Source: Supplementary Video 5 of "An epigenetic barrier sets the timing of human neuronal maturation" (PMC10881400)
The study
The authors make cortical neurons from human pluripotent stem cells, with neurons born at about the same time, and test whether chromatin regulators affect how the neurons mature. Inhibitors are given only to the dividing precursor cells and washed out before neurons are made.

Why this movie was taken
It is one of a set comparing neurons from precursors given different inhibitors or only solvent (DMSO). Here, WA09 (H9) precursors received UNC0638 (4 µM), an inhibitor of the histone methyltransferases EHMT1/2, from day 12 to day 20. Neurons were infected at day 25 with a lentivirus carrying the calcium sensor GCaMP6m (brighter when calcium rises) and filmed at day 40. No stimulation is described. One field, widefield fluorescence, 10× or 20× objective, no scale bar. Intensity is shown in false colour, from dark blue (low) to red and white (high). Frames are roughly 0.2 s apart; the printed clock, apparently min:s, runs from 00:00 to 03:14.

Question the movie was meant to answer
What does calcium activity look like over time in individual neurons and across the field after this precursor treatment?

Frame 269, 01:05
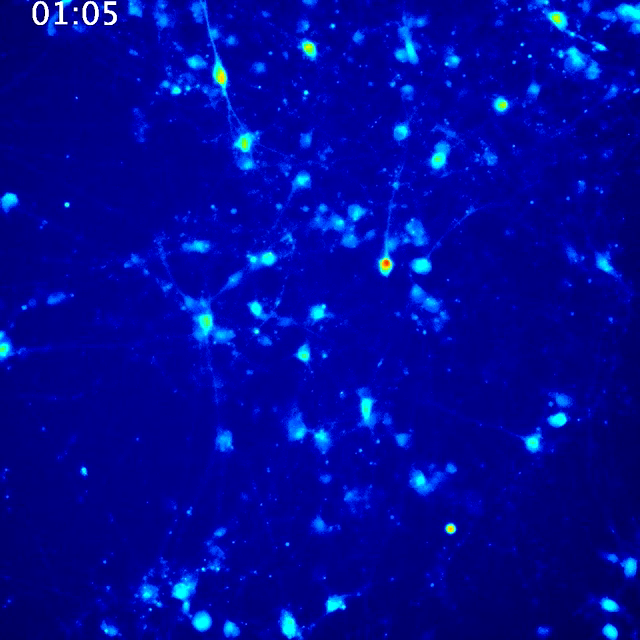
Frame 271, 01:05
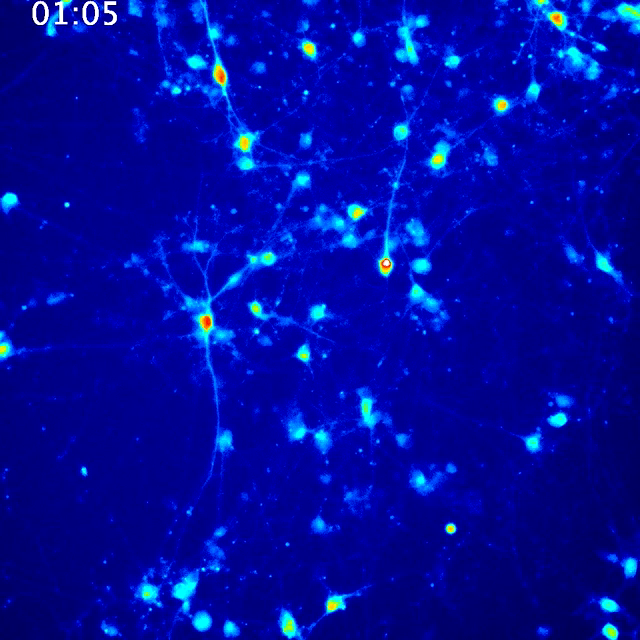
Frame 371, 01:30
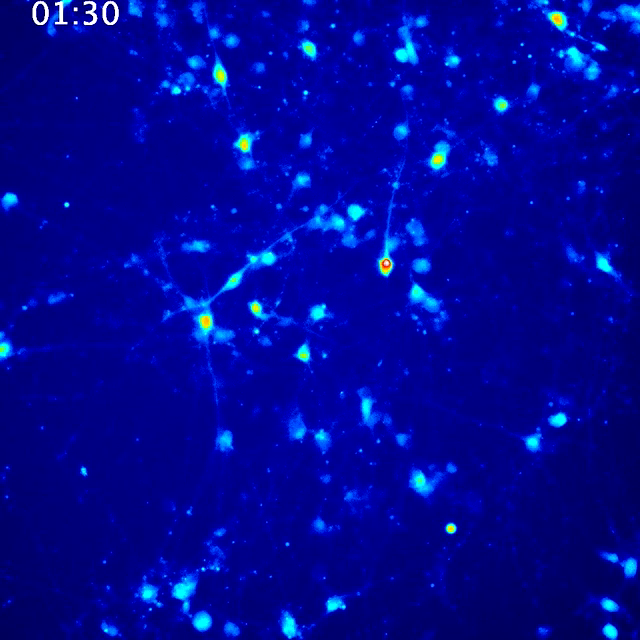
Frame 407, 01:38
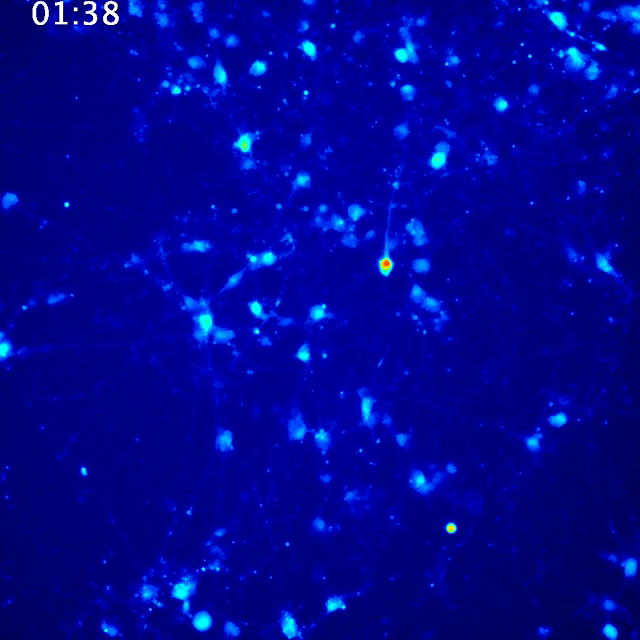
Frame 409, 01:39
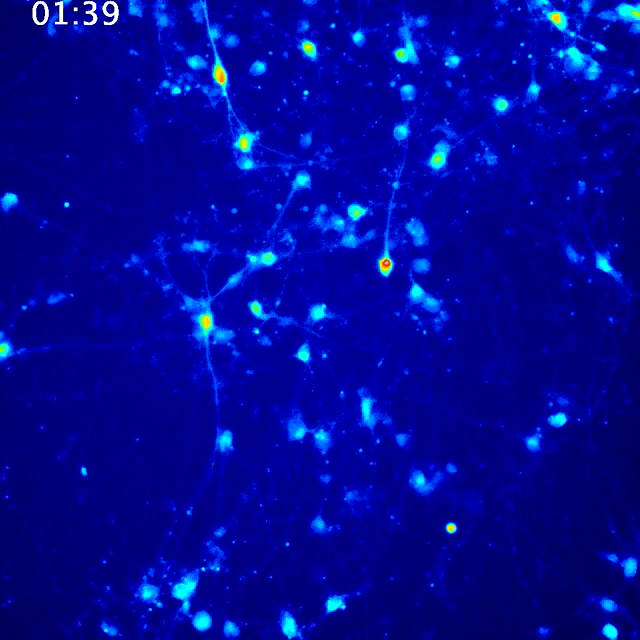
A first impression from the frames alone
One neuron builds up over successive episodes to a long calcium plateau while the network is quiet, then subsides. Seen: the soma is dim for about the first minute, rises slightly near 01:05, more at about 01:23, more again at 01:42-01:45 and strongly by 01:52. After about 02:00 it stays high to 02:16, then fades slowly through 02:34. The plateau far outlasts most neighbours' transients and spans the longest gap between network bursts. Inference: a slow change in excitability, such as a persistent inward current, waning potassium current, store-dependent calcium entry or neuromodulatory input, may have moved it from near-silent to tonic or repeated firing. Failing calcium control or phototoxicity could look similar, although the later decay and rejoining at 02:35 argue against simple cell death.

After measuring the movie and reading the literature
One neuron's growing bursts end in calcium plateau
One neuron, silent for 45 seconds, gave calcium bursts that grew about seventeen-fold from an unchanged resting level and then stayed high for about 46 seconds; late starts and slow plateaus also occur in untreated and solvent-control cultures, but the full sequence was seen in this one cell only and its cause is untested.

What cannot be settled comes first. These files hold no voltage recording, synaptic block or stain, so the proposed mechanism, a slow change in excitability, is untested. The complete sequence was found in one cell only.

The observation is real. The neuron beside the brightest cell is silent for 45 s, then gives five fast calcium events, each larger than the last, dF/F0 0.20 to 3.32. After each of the first four, calcium returns to its starting level. From about 110 s it does not: troughs climb to 2.9 F0, decay slows from about 2-6 s to as much as 22 s, and the signal stays above a third of its peak from 120 to 166 s. It then subsides, interrupted by a sharp event at 155 s, to 0.36 F0 near the end. Drift, focus and bleed-through are excluded. Growth is stepwise and starts earlier than the first reader saw. The plateau peaks in a burst-poor stretch, but follows one network burst and outlasts the next.

How unusual is it? Four growing events with reset and a later long plateau occurred in 1 of 192 cells with at least four events, and in 0 of 142 in the other five movies. An earlier five-event version missed the target itself and is void. Growth alone is not special: 3 of 192 cells grew at the start and 3 of 192 shrank at the end. The target was chosen because it looked striking, so one such cell is weak evidence for a distinct process.

The parts are ordinary. Late start with a run over 15 s appears in 7 of 120 active cells in untreated and DMSO movies, although stricter thresholds remove most of them and at 50%/20 s only the target remains. Those controls show that late plateaus do not need the inhibitor. They do not show that the full sequence is drug-independent: there is one field per condition.

Coupling to the network is weak (derivative correlation -0.02). Events lie near bursts without significance (p 0.07-0.085), and 7 of 12 large bursts had no event. Across movies late starters (29) and early stoppers (27) balance, which does not favour a general light-driven start, yet an effect of light or high-potassium buffer on one cell remains possible.

The paper reports amplitude, rate and synchrony, with one-minute traces and none for this inhibitor. The nearest opened work shows slow sodium removal sustaining calcium after bursts in mouse mitral cells. What is left is one spontaneous human example, worth voltage imaging with synaptic block, and no more.

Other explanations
1. Buffer exchange, light or temperature settling: about 20%. For: onset after 45 s of illumination; 1-2 min equilibration. Against: late starters 29, early stoppers 27 over six movies; that pools cells and cannot exclude a single-cell effect.
2. Calcium dysregulation from injury, phototoxicity or GCaMP load: about 15%. For: round soma, slow clearance. Against: decline to 0.36 F0 and a sharp event at 155 s. The film ends before full recovery.
3. Synaptic drive or recruitment: about 10%. For: 7 of 8 events within about 2.4 s of some network onset. Against: p=0.085 (all onsets) and 0.07 (large bursts); responses to only 5 of 12 large bursts; derivative correlation -0.02, lowest decile of active cells (rank 0.02). An earlier p=0.01 used double-counted onsets and is discounted.
4. Drift, focus, bleed-through, scaling: under 1%.
5. Glia: low. Paper's GFAP staining is negative at d40 in DMSO and EZH2i, but EHMT1/2i is not shown; this cell has fast onsets and one thin process.

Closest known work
PMC4684409 (opened in passages), nearest: mouse accessory olfactory mitral cells, slow Na+ removal sustains calcium after bursts, with about 2 s and about 200 s components. Same: prolonged calcium after strong bursting in one cell. Differs: evoked, mature olfactory cells, dendritic, mechanism tested. Left as new: one spontaneous example in a human immature cortical culture, preceded by growing events with full reset.
PMC4689513 (opened in passages): its primer; firing up to minutes.
PMC11452489 (opened in passages): plateau depolarizations dominate calcium signals in cultured neurons; hundreds of ms, not tens of seconds.
PMC4877528 (opened in passages): review; slow and uncorrelated transients in immature cortex, no escalating sequence in passages read.
PMC10673841 (abstract only): mechanically evoked calcium plateaus.

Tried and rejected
Drift, focus, repeated frames, bleed-through. Growth as a systematic pattern: rejected, 3/192 forward versus 3/192 mirrored; the two other forward hits (DMSO y517 x534, DOT1Li y434 x263) lack baseline reset and a long run. Five-event screen failed its positive control and was replaced. Closest-looking controls fail the full sequence: the DMSO cell (y263 x352) rises 163, 280, 285, 99, 403 from baselines already rising (0.19, 0.34, 0.83 F0); the untreated cell (y263 x597) gives 88, 100, 79, 113, 39, 152, not strict growth. General light-driven start: 29 late versus 27 early. Network entrainment: not significant. Long duration alone is not unique: 7 ROIs in this movie had runs over 15 s, some bleaching or bursting. My first report called this 'not a drug effect'; that was too wide and is withdrawn.

